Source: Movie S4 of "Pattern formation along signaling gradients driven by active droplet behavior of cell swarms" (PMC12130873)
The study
The authors grow Dictyostelium, a soil amoeba that finds bacteria by chemotaxis toward bacterial metabolites, on lawns of its bacterial food. They image the feeding front, where the amoebae meet the lawn, to follow the cells and their food source together. Cells without bacteria starve and enter development.

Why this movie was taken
It shows the feeding front from the side as well as from above, at a higher frame rate and with a smaller field of view than the companion top-view movie. According to the methods, the cells are AX2 with H2B-mCherry-labelled nuclei (shown orange) and the bacteria are GFP-labelled Klebsiella (shown green), on diluted SM agar under silicone oil. Light-sheet imaging with 10x objectives; maximum projections. Top panel: side view; bottom panel: bird's-eye view of the same sample. The printed clock runs from 4 to 125 min, which works out at about 15 s per frame. Scale bar 100 µm.

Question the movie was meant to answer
How do the shape and position of the amoeba population, and the distribution of the bacteria, change over time at the feeding front?

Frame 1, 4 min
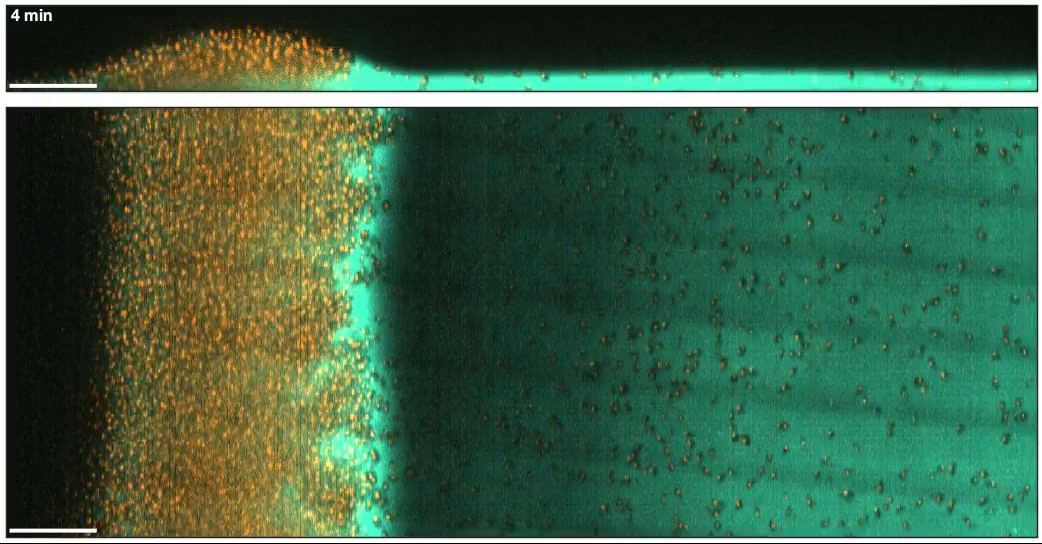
Dictyostelium amoebae are predators that crawl with actin-driven pseudopods, engulf bacteria by phagocytosis and digest them in phagosomes. They find prey by chemotaxis toward bacterial metabolites such as folate, and once food runs out they starve and switch to development. Here H2B-mCherry marks each amoeba's nucleus and GFP marks the Klebsiella, so the movie can ask how the predator population holds its shape and place as it consumes the lawn.

At 4 min the population is already split by its food supply. Most amoebae are packed into a band roughly 300 µm wide, which the side view shows to be a multilayered mound, several times taller than the lawn. Behind it the agar holds almost no bacterial GFP and few nuclei, so the lawn there has probably been eaten and most cells have stayed with the food. Bacteria persist under the mound's leading side and form a bright, raised, uneven ridge at its edge, perhaps heaped up by the advancing cells. GFP within the band could be uneaten or ingested bacteria.

Ahead, scattered single amoebae are embedded in the lawn, each nucleus inside a dark, cell-sized gap where its body displaces bacteria. The dimmer lawn beside the ridge may be partly optical, since its thickness changes little in side view.

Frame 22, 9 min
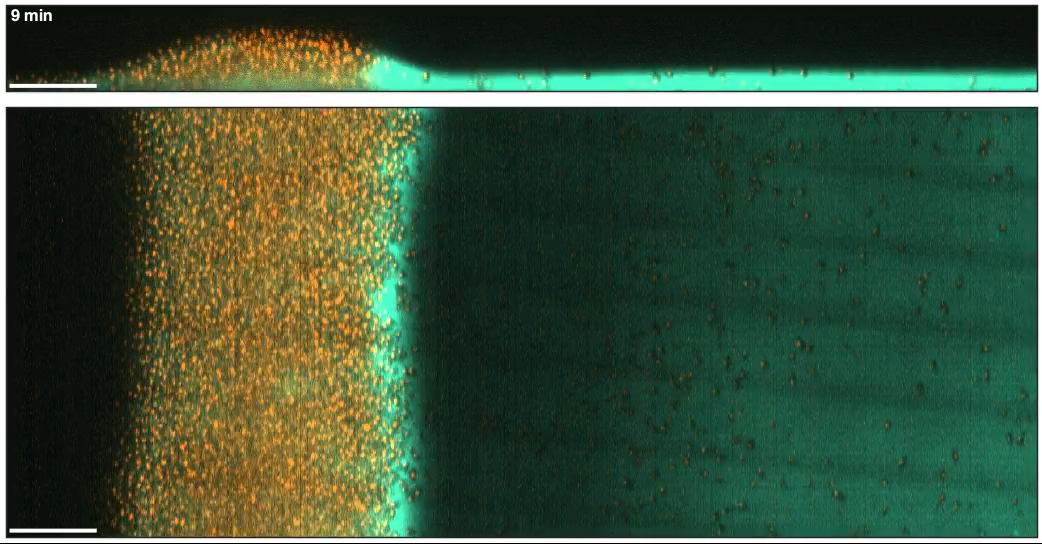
The amoeba mound is moving into the lawn as a unit. Its leading and rear edges have both advanced roughly 25 to 35 µm in 5 minutes, while its width and height have barely changed. Because the rear keeps up and leaves few nuclei behind, this is collective migration rather than spreading or growth, and 5 minutes is far too short for division to matter. The pace, about 6 µm/min, is plausible for single crawling Dictyostelium, so directed crawling up a gradient of bacterial metabolites could account for it, though no gradient is visible here.

The scattered amoebae ahead behave differently. They wander within the lawn with no net drift toward or away from the mound, so any directional cue probably exists only near the front, where bacteria are being removed.

At the front, amoebae have closed in on the bacterial pockets that indented the mound, leaving a narrower, straighter ridge seen from above. Phagocytosis probably removed some of these bacteria, but cells may also have covered or pushed them. In side view the ridge travels ahead of the mound, supporting heaping.

The lawn's broad dimming from above is probably optical or bleaching, since side-view thickness holds; the apparent loss of scattered amoebae is therefore uncertain.

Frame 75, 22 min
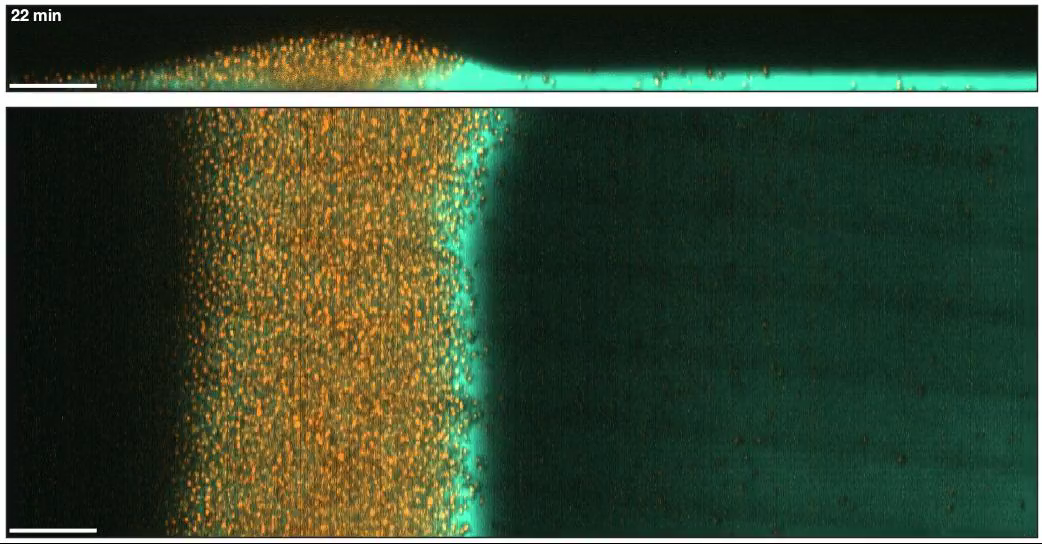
The amoeba mound is eating its way into the lawn at a near-steady pace. Front and crest have each moved roughly 80 to 90 µm in 13 minutes, about 6 to 7 µm/min, and the compact shape is largely kept. The rear advances slightly more slowly, and the side view shows a lower crest and a longer, thinner tail. Some cells are probably lagging where food is depleted. The GFP among them could be leftover bacteria or undigested phagosome contents.

The bacterial ridge has not grown, although the front has crossed this much lawn and GFP does not build up behind. Pushing alone would have piled bacteria higher, so phagocytosis must be removing them about as fast as the front meets them. Around 16 to 18 min one stretch of front lagged, forming a bay that had largely filled by 22 min, so local delays are evened out.

Scattered amoebae remain visible in the lawn from the side, so their fading from above is at least partly optical.

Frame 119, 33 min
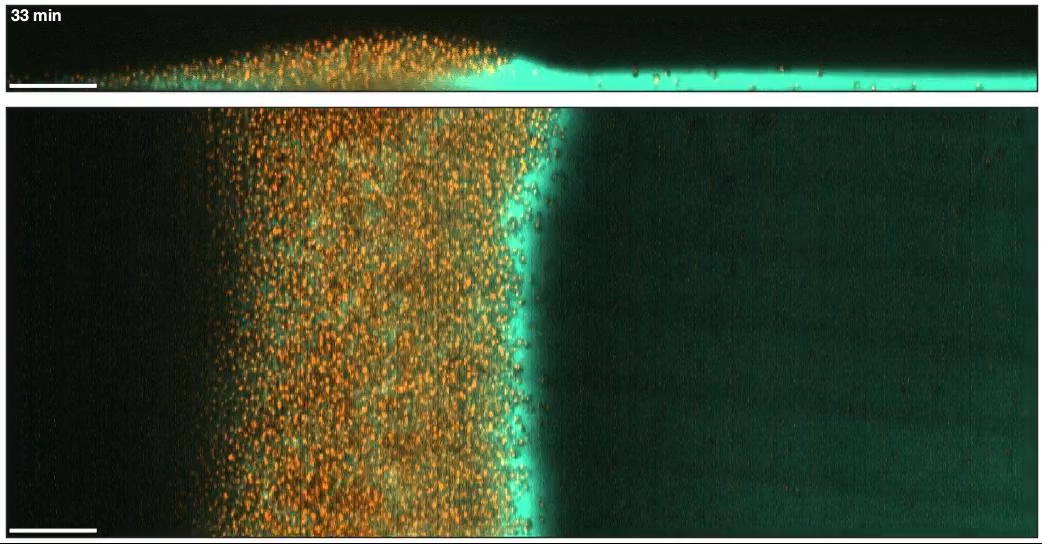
The amoebae keep advancing into the lawn, but the mound is becoming polarised between its feeding front and its rear. Front and crest moved about 60 to 70 µm in 11 minutes, while the rear moved only about 40 to 50 µm. The mound has therefore lengthened, with its crest nearer the front and a drawn-out tail of probably less-fed or slower cells.

The mound's interior, fairly uniform at 22 min, turned patchy from about 26 to 28 min. By 33 min many rear cells show nuclear mCherry with little GFP around them, while GFP stays mixed among front cells. Rear cells have probably run out of prey and digested or acid-quenched the GFP in their phagosomes.

From the side, bacteria form a wedge that tapers back under the leading cells for roughly 60 µm. At this pace, overridden bacteria may last about 10 minutes before being eaten.

Small indentations still close, but a broad bend in the front persists, so my earlier "evened out" applies only to short stretches.

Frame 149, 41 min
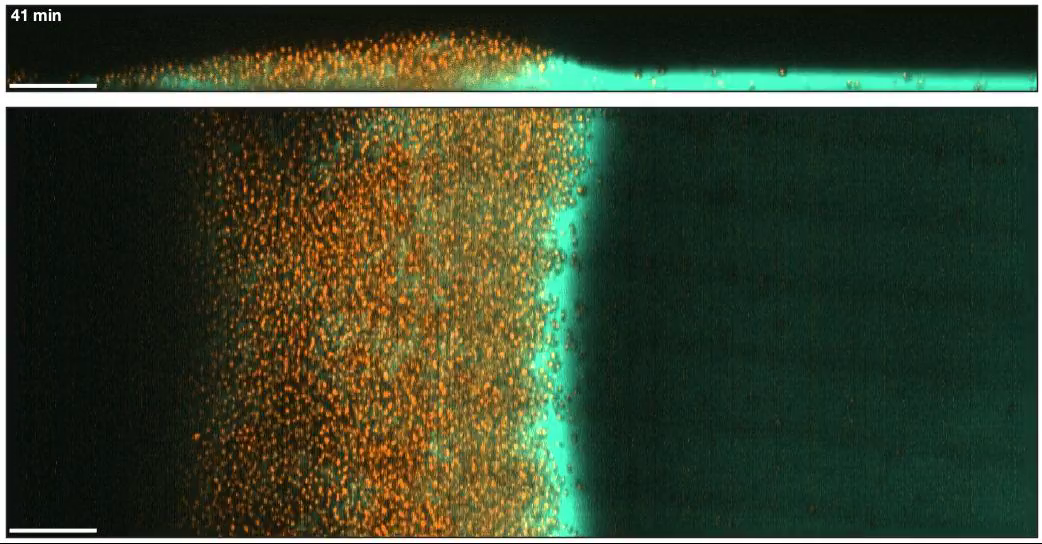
The amoeba population is now stretching apart, with front cells still feeding their way forward while the rear has almost stopped. The feeding front advanced about 40 to 50 µm in 8 minutes, near its earlier pace. The rear edge made little or no net progress, so the band widened to roughly 400 µm and no longer travels as one unit.

The rear cells have lost their direction, not just their speed. Nuclei on the mound's surface there slowed from several µm/min forward to near zero, and some are starting to creep away from the lawn, while surface cells nearer the front still move forward at about 6 to 7 µm/min. The mound has flattened behind its crest, but the outer tail keeps its thickness. A fairly clear boundary separates this GFP-poor rear from a front zone, roughly 130 to 150 µm deep, where GFP remains mixed among cells. One explanation is that front cells consume the bacteria and their attractants, leaving the rear with little directional cue; hunger or signalling between cells are alternatives. Some GFP persists at the tail's base, so clearance is incomplete.

From the side, the mound's leading slope now merges with the bacterial ridge. The broad bend is becoming shallower, so it too may even out, more slowly.

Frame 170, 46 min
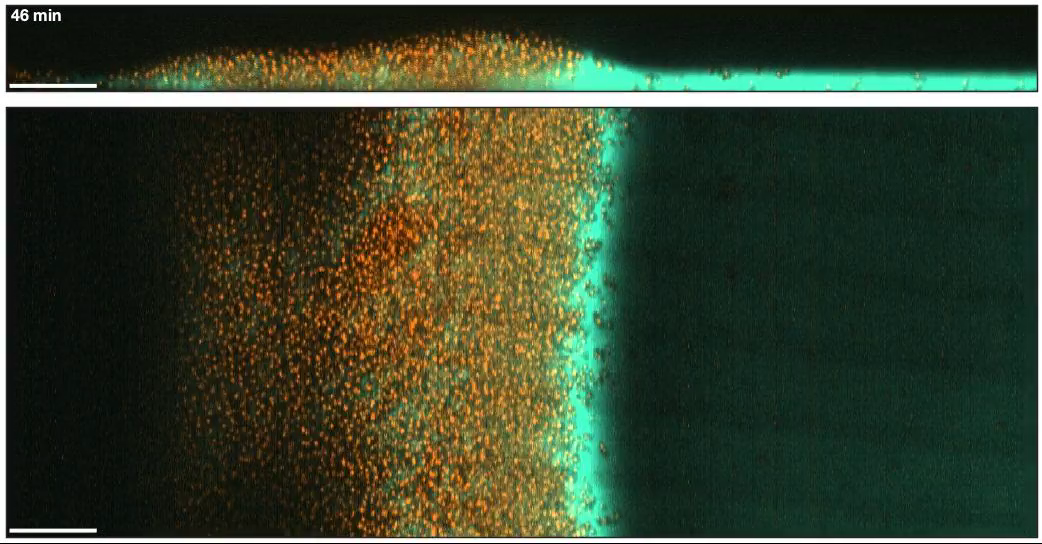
The amoeba population is being pulled apart by two opposite streams. The front advanced roughly 25 to 35 µm in 5 minutes, and behind the crest surface cells hurry toward it at about 10 µm/min. On the rear part of the mound, surface cells have turned round and crawl away from the lawn, reaching about 5 to 12 µm/min. Between the streams the mound is draining. The outer edge itself has slipped back only about 10 to 15 µm, so the retreating cells are piling up there, and the side view shows a new shoulder behind the crest.

From above, two rear areas look nearly empty, but the side view shows a sheet of cells 40 to 50 µm thick behind the crest; the view from above loses cells lying lower than about 30 µm, so those areas are thinned patches rather than bare agar. Why the rear cells reverse is not visible. They may follow another cue, avoid the depleted zone or be drawn to one another.

The GFP-poor cells, previously a broad zone, are reduced from above to irregular dense patches, the clearest beside the feeding band. This could be early clustering, but starvation-induced aggregation normally takes hours. A layer of GFP still underlies the rear cells, so they have some prey or residue left.

The broad bend in the front is nearly flat, and the bacterial ridge stays similar in size.

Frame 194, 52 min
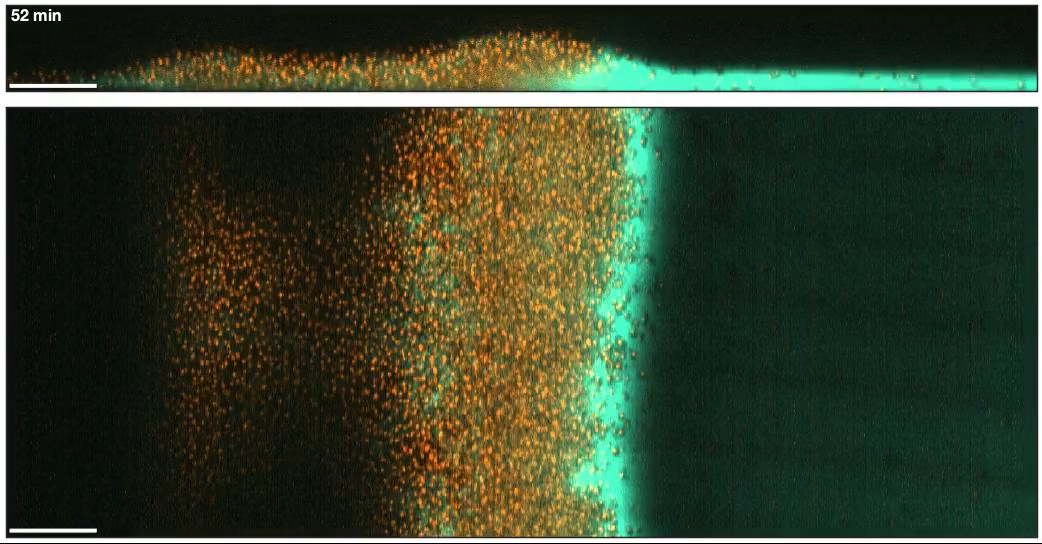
The amoeba population is separating into a compact feeding band and a rear group that is moving the other way. Over 6 minutes the front advanced roughly 35 to 45 µm on one flank but nearer 20 µm on the other. Meanwhile the rear group's outer edge retreated another 15 to 25 µm, with surface cells there crawling away from the lawn at about 6 to 13 µm/min. Surface cells on the band's rear slope move forward at about 9 to 15 µm/min. Cells between the groups therefore drain both ways, and simple stranding cannot explain the split. The side view now shows two humps, though the saddle is still about 40 µm thick, only slightly below the rear hump at about 44 µm.

Band cells probably keep following bacterial cues. Rear cells, with little GFP around their upper layers, seem to have lost that direction, yet a thinning GFP layer remains beneath them. The rear group is most visible along the middle of the old edge, where it is tallest.

The dense GFP-poor patch beside the band spread and blended into it within minutes, which weakens my early-clustering suggestion. The band's rear boundary is straighter, with GFP speckles exposed among its cells, perhaps uneaten bacteria.

On the slower flank a bacterial pocket persists and the ridge is broader, so the front is bent again. The wedge beneath leading cells looks longer, partly because the side projection combines both flanks; locally, feeding may also lag encounter.

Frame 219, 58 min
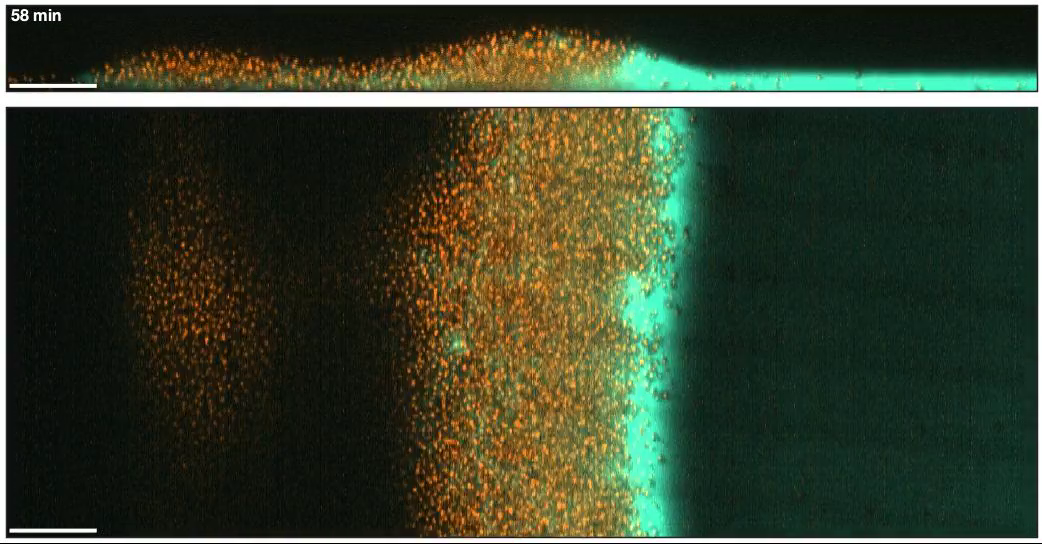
The two amoeba groups keep moving apart, and the rear group's retreat has quickened. In 6 minutes its outer edge shifted roughly 25 to 45 µm away from the lawn, while its surface cells crawl outward at about 9 to 13 µm/min. These cells may be leaving a region where attractants are used up, or responding to signals from one another; neither is visible here. The saddle has thinned from about 40 to 30 µm, still several nuclei deep from the side although it looks almost empty from above. GFP beneath the rear group is fading, probably because its cells are eating or digesting what remained.

At the front, the slower flank caught up, advancing about 40 to 50 µm against 30 to 40 µm on the other. Amoebae closed its bacterial pocket while a smaller one appeared mid-front. The bacterial wedge beneath the leading cells shortened, so phagocytosis has probably cleared part of that backlog. The ridge is now taller in side view, roughly 45 µm against 40 µm earlier, so some bacteria are being heaped as well as eaten.

Within the band, surface cells on the rear slope run forward at about 12 µm/min while leading cells make only 5 to 7. Rear slope cells are therefore closing up behind the front, which keeps the band compact.

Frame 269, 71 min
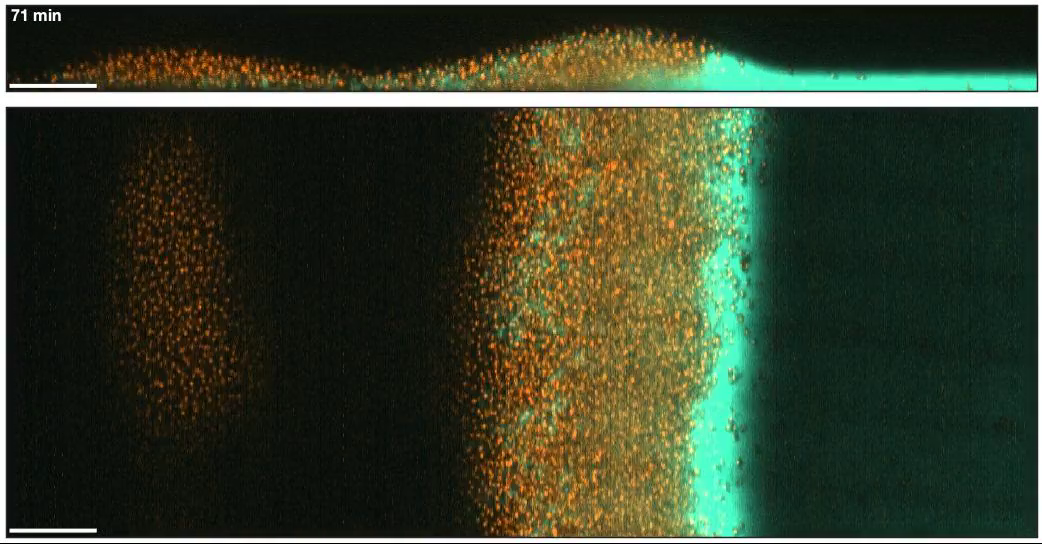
The feeding amoebae have become a self-contained travelling band again. Over 13 minutes the front advanced about 80 to 95 µm along most of its length and the crest about 100 µm or more. The band's rear edge made up nearly the same distance, because surface cells on its rear slope kept moving forward at about 11 to 13 µm/min, twice the pace of the leading cells. Having left its trailing cells behind, the band probably keeps only those near enough to the bacteria to follow their cues.

Among the sparse rearmost band cells, patchy GFP is increasingly exposed between nuclei. These patches move forward less than the band does, suggesting leftover bacteria or expelled undigested material on the agar.

The rear group drifted roughly another 25 to 45 µm away from the lawn, and its visible part lengthened along the old edge to about 320 µm. Its hump stayed about 45 µm high and its visible nuclei kept the same spacing, so it is being filled out by arriving cells rather than dispersing. The GFP beneath it has almost gone. The saddle is now a layer only about 15 µm thick.

Amoebae closed the mid-front pocket while another formed nearby, so uneven feeding keeps recurring. The strip of bacteria exposed ahead of the cells is now about 60 µm wide, against roughly 35 µm at 22 min, so slightly more bacteria are being heaped than removed.

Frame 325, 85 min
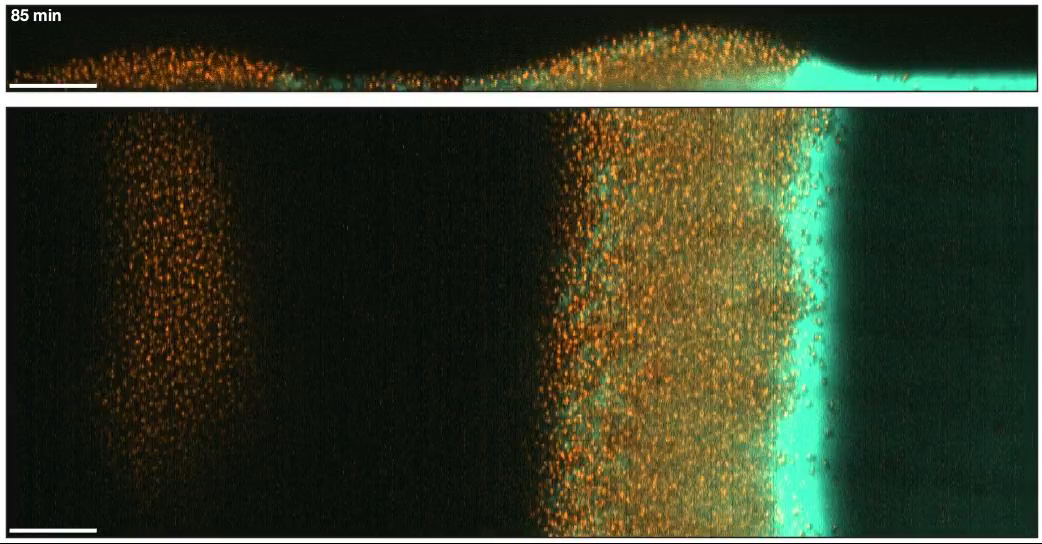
The feeding band is now travelling as a near-steady unit. Its front advanced about 85 to 100 µm in 14 minutes and its rear edge about 70 to 95 µm, so width and mound height barely changed. Its cells do not all move alike, however. Surface cells on the rear slope run forward at about 11 µm/min and leading cells at about 4 to 6, while cells near the agar often move more slowly than those above. The band probably keeps its shape by this internal turnover, with upper cells overtaking lower ones. The bacterial ridge and the wedge beneath the leading cells kept their size. One flank lagged with a deep bacterial pocket until about 83 min, then partly closed it, while a new notch opened on the other flank.

The rear group has largely stopped drifting from the lawn. Its visible part continues to extend along the old edge, to about 380 µm, with no loss of height or nuclear density, so it is thickening at its ends. Its hump facing the band became steeper, probably as intermediate cells joined one side or the other. No GFP remains above background beneath most of it, so these cells have probably cleared the last bacteria they sat on.

Between the groups, the side view shows a thin layer of nuclei with traces of GFP. This strengthens the case for material left on the agar, though its absence from above means little because that view misses such low layers.

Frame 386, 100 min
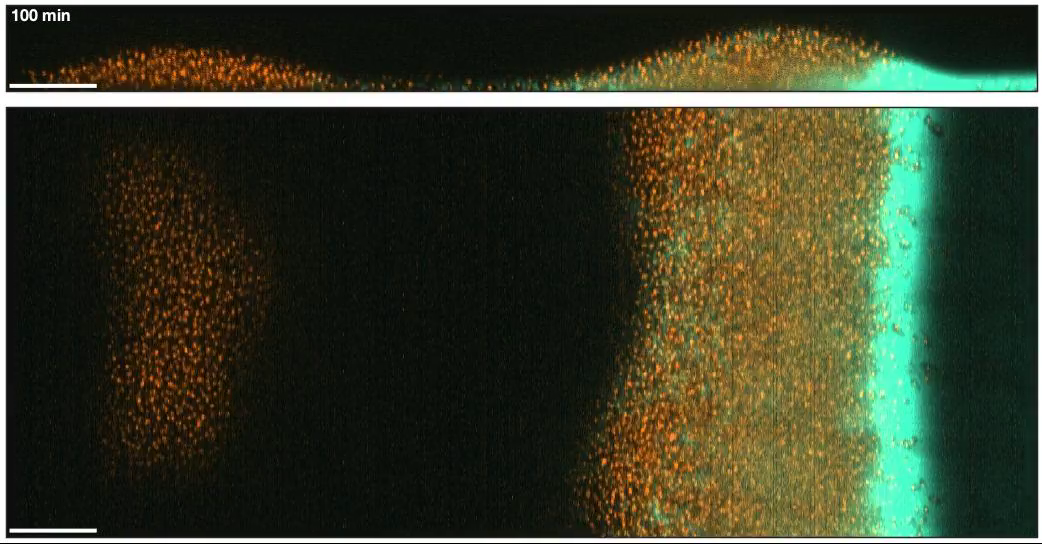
The feeding band keeps its pace but is starting to draw out a tail on one flank. Over 15 minutes its front advanced about 85 to 125 µm and the crest about 90 µm, while mound height and the bacterial ridge changed little. Amoebae closed the pocket and notch seen at 85 min. The front is now straighter, although smaller indentations came and went.

The rear edge kept up along the middle but made only about 60 µm on the lagging flank, where many nuclei have little GFP around them. The band there has widened by roughly 50 µm. A similar GFP-poor, slowing rear preceded the first separation, so these cells may be losing food cues too, but none have detached.

The rear group no longer extends along the old edge. Its visible part has shortened from about 380 to 350 µm, and its middle bulges about 20 to 35 µm toward the band, with its hump still about 48 µm high. Early gathering is possible, but loosely directed crawling or thinning at the group's ends could also explain it. Few nuclei remain in the saddle, and the GFP traces there are fading, perhaps eaten by those cells.

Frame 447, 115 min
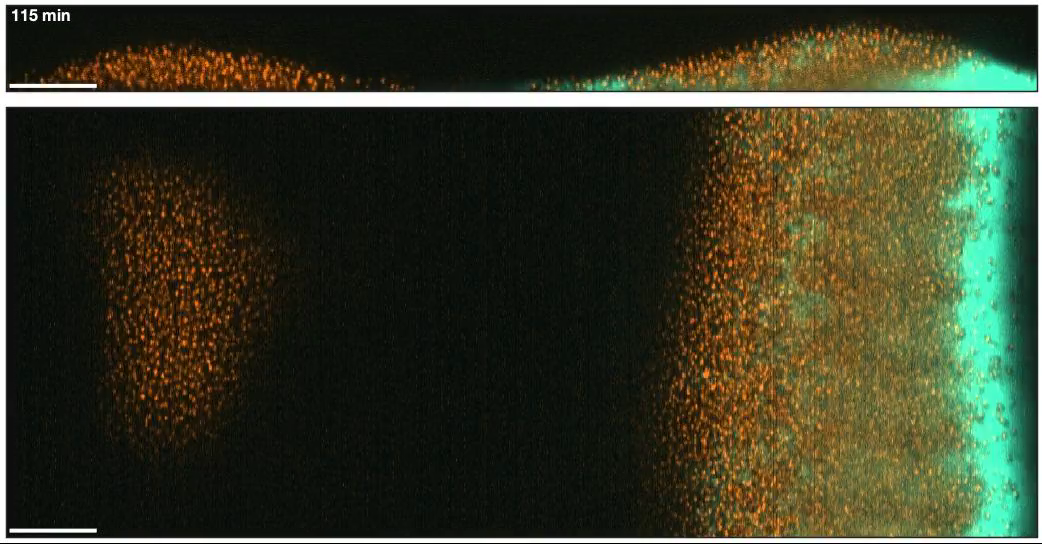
The feeding band keeps advancing, and its hungry rear is becoming continuous rather than confined to one flank. In 15 minutes the front moved about 85 to 120 µm, fastest on the previously lagging flank. That flank's rear edge sped up to roughly 80 to 110 µm at most, so it has not separated as I suspected, although the band there is still slightly wider. The middle rear slowed to about 55 to 70 µm, and GFP-poor cells now form a strip along the whole rear. In side view the tail is longer and thinner, with GFP at its base; its low outer end advanced only about 40 µm. This resembles the lead-up to the first separation, probably because cells far from prey lose directional cues.

Amoebae closed bacterial pockets at mid-front while another opened on one flank; the ridge keeps a similar width, so feeding now roughly matches encounter.

The rear group's visible part shortened further, from about 350 to 320 µm, as it spread slightly at its outer edge and by about 10 µm at its inner bulge. It is becoming rounder, but its hump rose only from about 48 to 50 µm and nuclear spacing did not tighten, so aggregation remains unproven. The saddle's central stretch is now nearly empty even from the side.

